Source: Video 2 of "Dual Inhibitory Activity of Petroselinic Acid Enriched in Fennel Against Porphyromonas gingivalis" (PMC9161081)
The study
The authors test plant extracts, in particular an n-hexane extract of fennel seeds dissolved in DMSO, on the oral bacterium Porphyromonas gingivalis, and examine growth, survival, cell surface and secreted proteases.

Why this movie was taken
It belongs to a set following the surface of living bacteria by high-speed atomic force microscopy, with extract or with solvent alone. This one is the solvent (vehicle) control: wild-type strain ATCC 33277 in PBS, immobilized on a glass slide and given 1% DMSO without extract. There is no fluorescent marker; the greyscale comes from the scanning tip, and brighter probably means higher. The pale rounded objects are bacterial cells. Single panel, 3,000 × 2,250 nm, 320 × 240 pixels (about 9.4 nm per pixel). Images were taken at 0.1 per second (one every 10 s); 120 frames, so about 20 min. No clock or scale bar is printed.

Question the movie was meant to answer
What, if anything, happens to the shape, size and surface of the cells over time after the solvent alone is added?

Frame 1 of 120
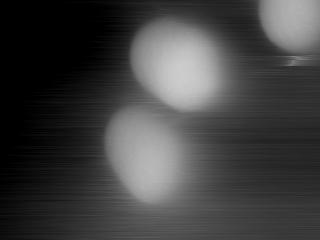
Porphyromonas gingivalis is a non-motile, Gram-negative anaerobe of the gum pocket, and these cells show its short coccobacillus form: two whole cells, each roughly 1 µm long and slightly narrower, lie close together, with part of a third nearby. From other work, the envelope is an inner membrane, a thin peptidoglycan wall and an outer membrane carrying lipopolysaccharide, fimbriae and gingipain proteases, and it sheds vesicles. Turgor pressing against the wall keeps the cell plump, while the outer membrane is the barrier a lipophilic extract would meet first. Here the cells receive only 1% DMSO, a small solvent that crosses membranes easily, so the movie tests whether solvent, buffer and repeated tip contact disturb that envelope by themselves.

At the start the cells look intact: each is a smooth, convex dome without pits, collapse or obvious blebs, as expected of a pressurised cell. The upper cell stands higher than its neighbour, perhaps because it is thicker or sits differently on the glass. The pair could be recent sisters or chance neighbours. The soft trailing flanks partly reflect the tip, and fimbriae or small vesicles are not resolved. Intact shape does not prove viability, particularly for an anaerobe in nutrient-free PBS, where little growth is expected.

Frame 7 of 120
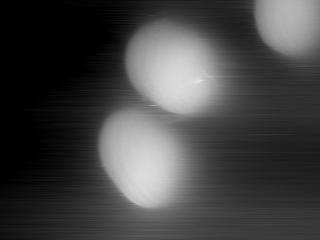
The cells hold their shape through the first minute in 1% DMSO: both whole cells and the partly visible third stay smooth, convex and about the same size, with no pitting, flattening or collapse. Turgor and the wall therefore seem to be coping with solvent and tip contact so far. All three shift together by a few tens of nanometres, which is drift, not movement of cells that lack motility.

The upper cell gains a tiny raised spot on its shoulder, present by the second scan and at the same place on the cell ever since, so it is not random noise. It could be a small outer-membrane bleb or vesicle, an attached particle, or a surface fibre catching the tip. In the latest scan a thin slanted line also crosses the flank beside it. A faint slanted ridge, roughly 300 nm long, joins the upper cell's lower end to the lower cell's flank in several of these scans. In other work this strain's cells can be joined by bundled FimA fimbriae (PMC12785474), so a fibre bundle is possible, though a tip effect in the narrow gap is too.

The earlier height difference between the two cells was probably not real, because the lower cell matched its neighbour within one scan without its outline growing, suggesting tip or feedback settling rather than swelling.

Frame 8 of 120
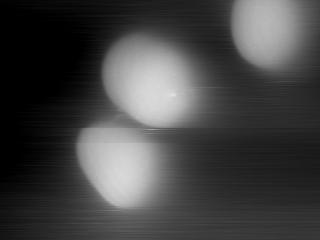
The cells show no biological response in these ten seconds. The upper cell and the partly visible third move together by about 250 nm, keeping their spacing and outlines, so the scan field has moved over attached cells; the jump is much larger than the earlier drift. The third cell now shows more of its body, with the same smooth, convex surface.

The lower cell looks shorter and flat-topped, but it has not shrunk or been cut. A scan jump partway through this frame has skipped a strip of its upper part, and the abrupt height steps cross cell and glass alike. Turgor loss would instead lower or wrinkle the dome itself, and its remaining surface is still smooth and full.

The raised spot travels with the upper cell's shoulder, which supports something on or attached to the envelope. It shows no clear growth, so nothing suggests a bleb enlarging in 1% DMSO.

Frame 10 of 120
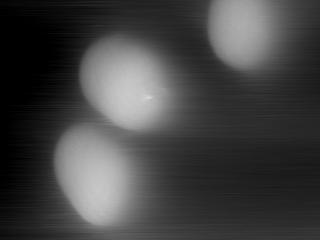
The lower cell is whole again, with its rounded upper end back and a smooth oval outline about 1 µm long. This confirms that its flat top was a strip missed by the scan: no bacterium could rebuild a missing piece of wall and membrane within one 10 s scan. All three cells then shift together by roughly 200 nm with their spacing unchanged, so they remain fixed to the glass and the field has moved again.

All three cells also read lower in the latest scan, yet none narrows, wrinkles or pits. Separate cells losing turgor by the same amount in the same few seconds is unlikely, so a change in height scaling is the better explanation, though the greyscale cannot exclude a small real loss.

The raised spot keeps its place on the upper cell's shoulder without clear growth. After about a minute and a half of recording, neither 1% DMSO nor the tip has visibly altered the envelope.

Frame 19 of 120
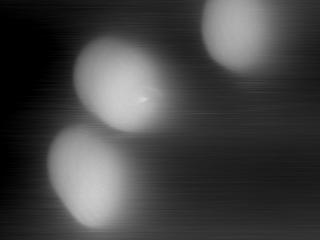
The cells keep a steady shape over these 90 seconds, with no sign that 1% DMSO is weakening the wall or outer membrane. All three stay smooth and convex, and the two whole cells keep their length, width and spacing while the group drifts together by about 50 nm. The cells also read no lower than before, which weakens the idea that the earlier shared drop was turgor loss.

This stability fits a solvent that permeates quickly: 1% DMSO adds roughly 140 mM of solute, but it should equilibrate across the membranes within seconds, so any osmotic shrinkage would probably be brief and may have ended before recording began. The absence of visible growth says little, because even in rich medium this species takes hours to double.

The upper cell carries a second fine feature beside the raised spot: a slanted ridge, some 150 nm long, on its trailing flank. It lies oblique to the scan lines and returns scan after scan at the same place on the cell, so it is probably a real surface fibre or fold of envelope rather than noise. The raised spot also stays put, and its outline flickers without steady enlargement, so it gives no evidence of a growing bleb.

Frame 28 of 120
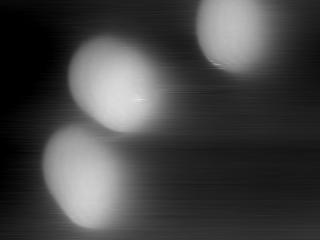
The cells are still holding their envelopes intact about four and a half minutes into recording. The two whole cells keep their length, width and convex, unpitted surfaces, so the wall and turgor seem to bear both 1% DMSO and repeated tip contact. The group drifts together by about 50 nm with unchanged spacing, as expected of cells fixed to the glass.

The slanted fibre-like ridge on the upper cell's trailing flank swings steeper and reads longer, up to about 200 nm, around the fourth to sixth minute-fraction scans before breaking into streaks and losing its form in the last two. A flexible fibre or strand of envelope being pulled by the tip could behave like this. The raised spot beside it keeps its place, alternating between a compact mark and broken streaks; a soft vesicle or fibre nudged by the tip would do this, though unsteady tracking would look similar. It is not growing.

The third cell shows small bright streaks at its lower edge in the last two scans. They may be loose surface material or a particle catching there, or poor tracking on a steep flank. The cell's outline there is not bulging or indented, so this is not yet evidence of membrane damage.

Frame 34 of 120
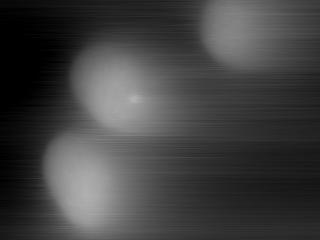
The cells probably keep their wall and turgor through this minute, although all three now read lower, most sharply in the latest scan, after reading their highest in the first. They do not fade in step: in two of these scans the lower cell still reads high while the upper and third cells drop. That unevenness alone could mean that cells lose water separately, but the glass beside the upper cell reads higher as the cells fade, and their trailing flanks smear further. A tip whose contact weakens and recovers within a scan explains this better than deflation. The surfaces that can still be traced remain convex and unpitted, but this scan cannot exclude a small real height loss.

The streaks on the third cell's lower edge are gone by the second scan and leave no bulge or notch, which weakens any reading of membrane damage. The slanted ridge on the upper cell's flank is also lost, with only streaks along the scan lines in its place, so a loose fibre may have been moved or detached. The raised spot becomes a more compact bump and sits roughly 50 nm closer to the cell's crest. A loosely tethered vesicle or fibre could have shifted, but changed tip contact could give the same displacement.

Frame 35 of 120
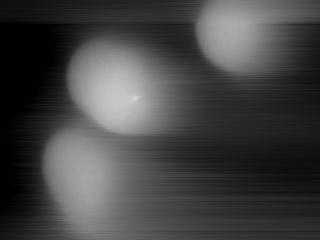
The upper cell and the partly visible third cell regain a full, convex profile within one 10 s scan. This supports the view that their earlier shared fading was poor tip tracking rather than deflation. A cell can change volume in seconds if water moves, but no new osmotic change is known here, and an abrupt height step near the edge of the field crosses the third cell and the glass together. Their outlines read a few tens of nanometres broader because their flanks are traced more sharply, so this is not good evidence of swelling.

The lower cell stays low and its far end blurs into the glass, yet its better-traced side keeps its position and curvature without pits or wrinkles. Tracking that varies during the scan probably explains the mismatch, though a small real height loss in this one cell cannot be excluded.

The raised spot stays on the upper cell's shoulder as a narrower, slanted mark. It has not enlarged, so there is still no sign of a growing bleb in 1% DMSO.

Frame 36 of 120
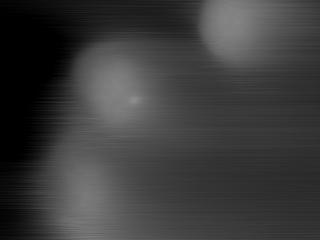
The cells most likely have not changed in these ten seconds; the tip has largely lost contact with their flanks. All three read lower at once, and the two whole cells lose their crisp margins, leaving only blurred crests, while the glass between and beyond them reads no lower or even slightly higher. Lysis or turgor loss should leave a traceable flattened, wrinkled or pitted envelope, and would be unlikely to strike separate cells in the same scan just after two of them had read full. A weakly engaged tip would instead skim the tops and make the cells look narrower, so the apparent shrinkage is not a measure of size.

The raised spot stays within about 15 nm of its place on the upper cell, broader and fainter, so that patch of envelope and whatever sits on it remain. The lower cell is too poorly traced to judge, and a small real height loss there stays possible. This scan neither shows nor rules out a subtle DMSO effect.

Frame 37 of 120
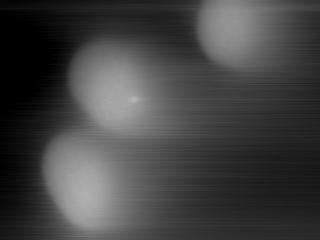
All three cells are still plump and intact, although the tip is only partly tracing them again. The lower cell, which could not be judged ten seconds ago, is once more a smooth, convex oval about 1 µm long and reads at least as high as its neighbour. The upper cell and the partly visible third also regain rounded outlines in the same scan. All three still read lower than before the fading, and their margins stay soft, so recovery is incomplete. A cell that had lysed or torn its envelope could not rebuild wall, membranes and turgor in ten seconds, so the collapse in the previous scan was almost certainly poor tip contact. The remaining shortfall is probably the same effect; a small reversible loss of water is possible in principle, but nothing known here would drive it in separate cells at once.

The poor contact has left no dent, pit or displaced cell. The raised spot is compact again and within about 15 nm of its previous place, so it remains attached and is not growing. Six minutes into recording, 1% DMSO has caused no change in cell shape that this partly traced scan can resolve.

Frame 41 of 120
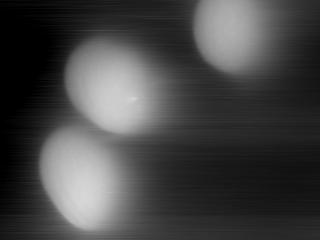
The cells keep their wall and turgor over these 40 seconds. All three come to read higher, and their visible outlines extend outward by roughly 20–60 nm, but this is probably not swelling: their blurred flanks sharpen and the glass on their trailing side reads lower at the same time. That fits a tip following steep slopes more faithfully as contact is restored over several scans. Water entry could in principle plump the cells, but any DMSO-driven volume change should have settled within seconds of addition, and both whole cells are still about 1 µm long. A few per cent of real swelling cannot be excluded.

The lower cell shows short streaks at its leading margin in a single scan, then a smooth edge again, so nothing lasting formed there. The upper cell's raised spot holds its place within about 10 nm and becomes finer rather than larger. A firmly attached particle or small vesicle fits that better than a growing bleb.

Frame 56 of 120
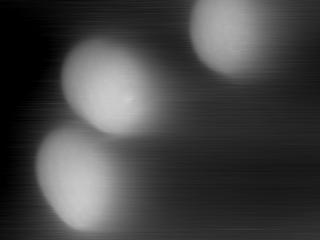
The cells go on holding their shape, and about nine minutes into recording nothing suggests that 1% DMSO is slowly weakening the wall or outer membrane. Both whole cells keep their length, width and smooth, convex surfaces, and all three drift together by only about 30 nm with unchanged spacing. The broader outlines I noted at frame 41 have not widened further, which argues against progressive swelling, as would follow if the wall were yielding to turgor. All three read slightly lower and their flanks are a little softer, but their leading margins hold, so weaker tip tracking explains this better than water loss.

The upper cell's raised spot keeps its place on the envelope. It draws out into a slanted streak, becomes compact again, then turns fainter in the latest scans. A soft vesicle or fibre deflected by the tip could do this, as could changing tip contact; the fading does not show that it has detached or been absorbed.

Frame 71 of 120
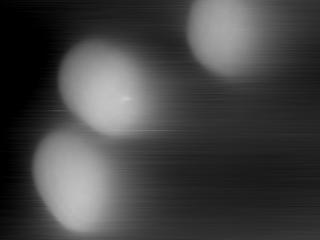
The cells remain in a mechanical steady state almost twelve minutes into recording. Both whole cells keep their length, width and smooth, convex surfaces, so the wall still seems to balance turgor in 1% DMSO. Neither forms a constriction at its middle, which fits cells that are not dividing in nutrient-free PBS, though this is far too short a time to judge growth. The group drifts together by about 30 nm, as attached, non-motile cells would. All three read slightly lower, but their outlines do not narrow or wrinkle, so this is weak evidence for water loss.

The upper cell's raised spot becomes distinct again within the first scans of the interval and stays clear at the same place on the envelope. Its earlier fading was therefore not detachment or absorption. It still varies between a compact mark and a short streak without steady growth, which favours a persistent attached particle, vesicle or fibre over an expanding bleb. The thin line at that cell's lower edge runs on over the glass in a single scan, so it is probably a tip disturbance rather than shed membrane.

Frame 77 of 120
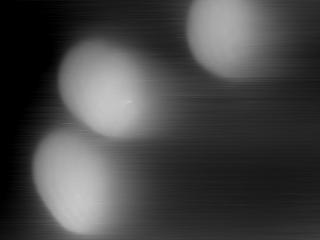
The cells stay in the same steady state nearly thirteen minutes into recording. All three keep smooth, convex surfaces and unchanged spacing, with no pitting, collapse or steady widening, so the wall still appears to hold its shape against turgor in 1% DMSO. Their trailing flanks blur slightly more while the leading margins stay fixed, which points to tip tracking rather than swelling. The line at the upper cell's lower edge is gone by the next scan and leaves no mark, supporting a tip disturbance over shed membrane.

The upper cell's raised spot persists but alternates between a short slanted streak and a smaller mark, ending a few tens of nanometres further down the shoulder. That is within its usual variation: a soft vesicle or fibre may be bending under the tip, or the tip may be catching a different part of it. It is not enlarging, so it still does not behave like a growing bleb.

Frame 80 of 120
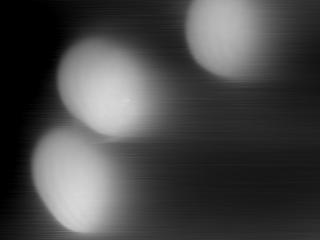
The cells stay the same size and shape over these 30 seconds, so nothing suggests that 1% DMSO is changing turgor or the envelope. All three read higher, lower, then higher again in successive scans while their leading margins move by no more than about 10 nm. Separate cells would hardly swell and shrink together on that rhythm, so alternating tip contact or scan direction is more likely. The raised spot only fluctuates in clarity.

A slanted ridge, a few hundred nanometres long, shows again between the upper cell's lower end and the lower cell's flank. It is clear in two scans and faint in the scan between, in step with the higher readings. It has the place and slant of the ridge seen there in the first minute, so it probably persisted and is resolved only when the tip traces the gap well. A strand joining the two cells is plausible: this strain is known for unusually long FimA fimbriae, and other work shows its cells connected by bundled fimbriae (PMC12785474). Stretched envelope material would look the same, and a repeatable tip artefact in a narrow gap is not excluded.

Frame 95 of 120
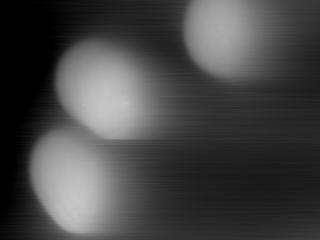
The cells keep their form nearly sixteen minutes into recording, so the wall still appears to hold against turgor in 1% DMSO. Both whole cells stay smooth, convex and about 1 µm long, and the group drifts together by only 20–30 nm. All three gradually read lower without narrowing, wrinkling or pitting, which fits slow height or tracking drift better than water loss, though a small shared loss cannot be ruled out.

The slanted ridge joining the two cells, seen on and off since the first minute, stays for a scan or two and then breaks into streaks across the gap and glass. It is not seen clearly again, and its site reads lower afterwards while the rest of the gap does not. The tip has probably broken or swept away a strand of fimbriae or envelope material, though a lasting change in how the tip leaves the cell could also hide it. The upper cell's lower end looks squared off from the very next scans. Losing material there would expose a steeper edge, but the straight edge also follows the scan line onto the glass, so abrupt tip release contributes and a reshaped or cut wall is unlikely.

The raised spot drifts with its cell and still does not grow, as expected of something attached to the envelope.

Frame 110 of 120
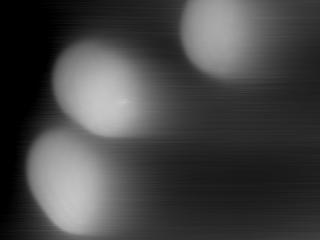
The cells remain in their mechanical steady state some eighteen minutes into recording, with no sign that wall or outer membrane is giving way in 1% DMSO. Both whole cells keep their size and smooth, convex surfaces, and all three drift together by only about 25 nm. They no longer read progressively lower, which weakens the small shared water loss I could not exclude.

The upper cell's squared-off lower end softens over several scans into a more rounded outline, while the step running from it onto the glass fades. This supports abrupt tip release over a cut or reshaped wall, although the end is still slightly flattened. The slanted ridge between the cells does not return clearly, so whether it was ever envelope material remains unresolved.

The raised spot switches between a compact mark, split streaks and a slanted streak at the same place. That reversibility fits something attached and perhaps soft, or varying tip contact, rather than a growing bleb.

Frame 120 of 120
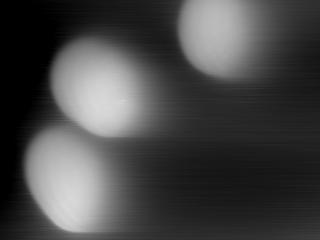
The cells end the recording, about 20 minutes in, with their form intact: both whole cells are still smooth, convex and about 1 µm long, so the wall still appears to hold against turgor in 1% DMSO. All three come to read higher, mostly in the first half of this interval, but their outlines only drift together by about 25 nm without widening. A shared change in height tracking therefore explains this better than swelling.

The upper cell's flattened lower end sharpens again, so the softening I described at frame 110 did not last. The lower cell now shows a similar straight edge, also running along the scan line onto the glass, which further favours tip release over reshaped walls.

The raised spot becomes fainter but stays in place, never having grown like a bleb, and the rest of the surface is no rougher than at the start. Solvent and scanning thus cause no lasting change in cell shape or size resolvable here. The losses are of fine features, the flank ridge and the ridge between the cells, which the tip could have removed. Viability, protease activity and finer outer-membrane changes remain untested.

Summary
*Porphyromonas gingivalis* cells keep their short ovoid form because turgor presses the inner membrane against a thin peptidoglycan wall, with the outer membrane anchored outside. DMSO crosses membranes readily, so any osmotic shrinkage should last seconds and may have preceded recording; in *E. coli*, most shrinkage after an osmotic shock takes about 5 s (PMC3325977). Over 20 min in 1% DMSO, two whole cells and part of a third stay smooth and convex, and the whole cells remain about 1 µm long. None bursts, wrinkles, pits or constricts. The cells hold their relative spacing, as expected of attached, non-motile bacteria; their shared shifts, largest in the first 90 s, are movements of the field. Three fine features do show: a raised spot on the upper cell from the second scan to the end, a fibre-like ridge on that cell's flank for about the first 4 min, and a slanted ridge between the two whole cells, seen on and off until nearly 14 min. Between about 5 and 7 min the cells fade unevenly, most strongly in one scan, and recover over the next 50 s; poor tip contact explains this best. Flattened lower ends after about 14 min follow the scan line onto the glass, so they are probably mainly tip effects.

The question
Nothing lasting happens to cell shape or size, and the surface gets no rougher, after solvent alone at this resolution. The movie answers clearly for gross change: frames 1, 19, 77 and 120 show the same cells intact, and frames 37–41 show full outlines returning after the fading of frames 30–36. The same imaging can detect damage: in two companion movies that file order marks as extract-treated, cells turn lumpy and irregular within about 3–7 min, whereas the other solvent field stays smooth for 31 min. It answers only partly for fine change. Variable tip tracking could hide a few per cent of swelling or height loss, the greyscale gives no absolute height, and pores, single fimbriae and most vesicles are unresolved. It cannot show viability or protease activity, covers three cells, and has no pre-DMSO baseline.

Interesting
1. A slanted ridge, about 300 nm long, joins the two whole cells from the second scan, recurs at the same place, and vanishes in one scan at frame 83; the upper cell's lower end then looks squared off. It could be bundled fimbriae, which connect cells of this strain in other work (PMC12785474), or stretched envelope, broken by the tip. Confidence is moderate that it is real, low on what it is. Another scan direction and a *fimA* mutant would test this.

2. A second oblique ridge, 150–200 nm long, lies on the upper cell's flank in consecutive scans from about frame 10, swings steeper near frames 23–26, then breaks into streaks. I am fairly sure it is real surface material, perhaps a fibre pulled by the tip. Lower force and anti-FimA labelling could tell.

3. The upper cell acquires a raised spot within seconds, which stays within roughly 60 nm of one place while changing form and never growing steadily. It could be a tethered outer-membrane vesicle, fibre or particle. I am fairly sure it is attached, but unsure what it is. Gentler, faster small-area scans, followed by electron microscopy or anti-LPS labelling, could tell.

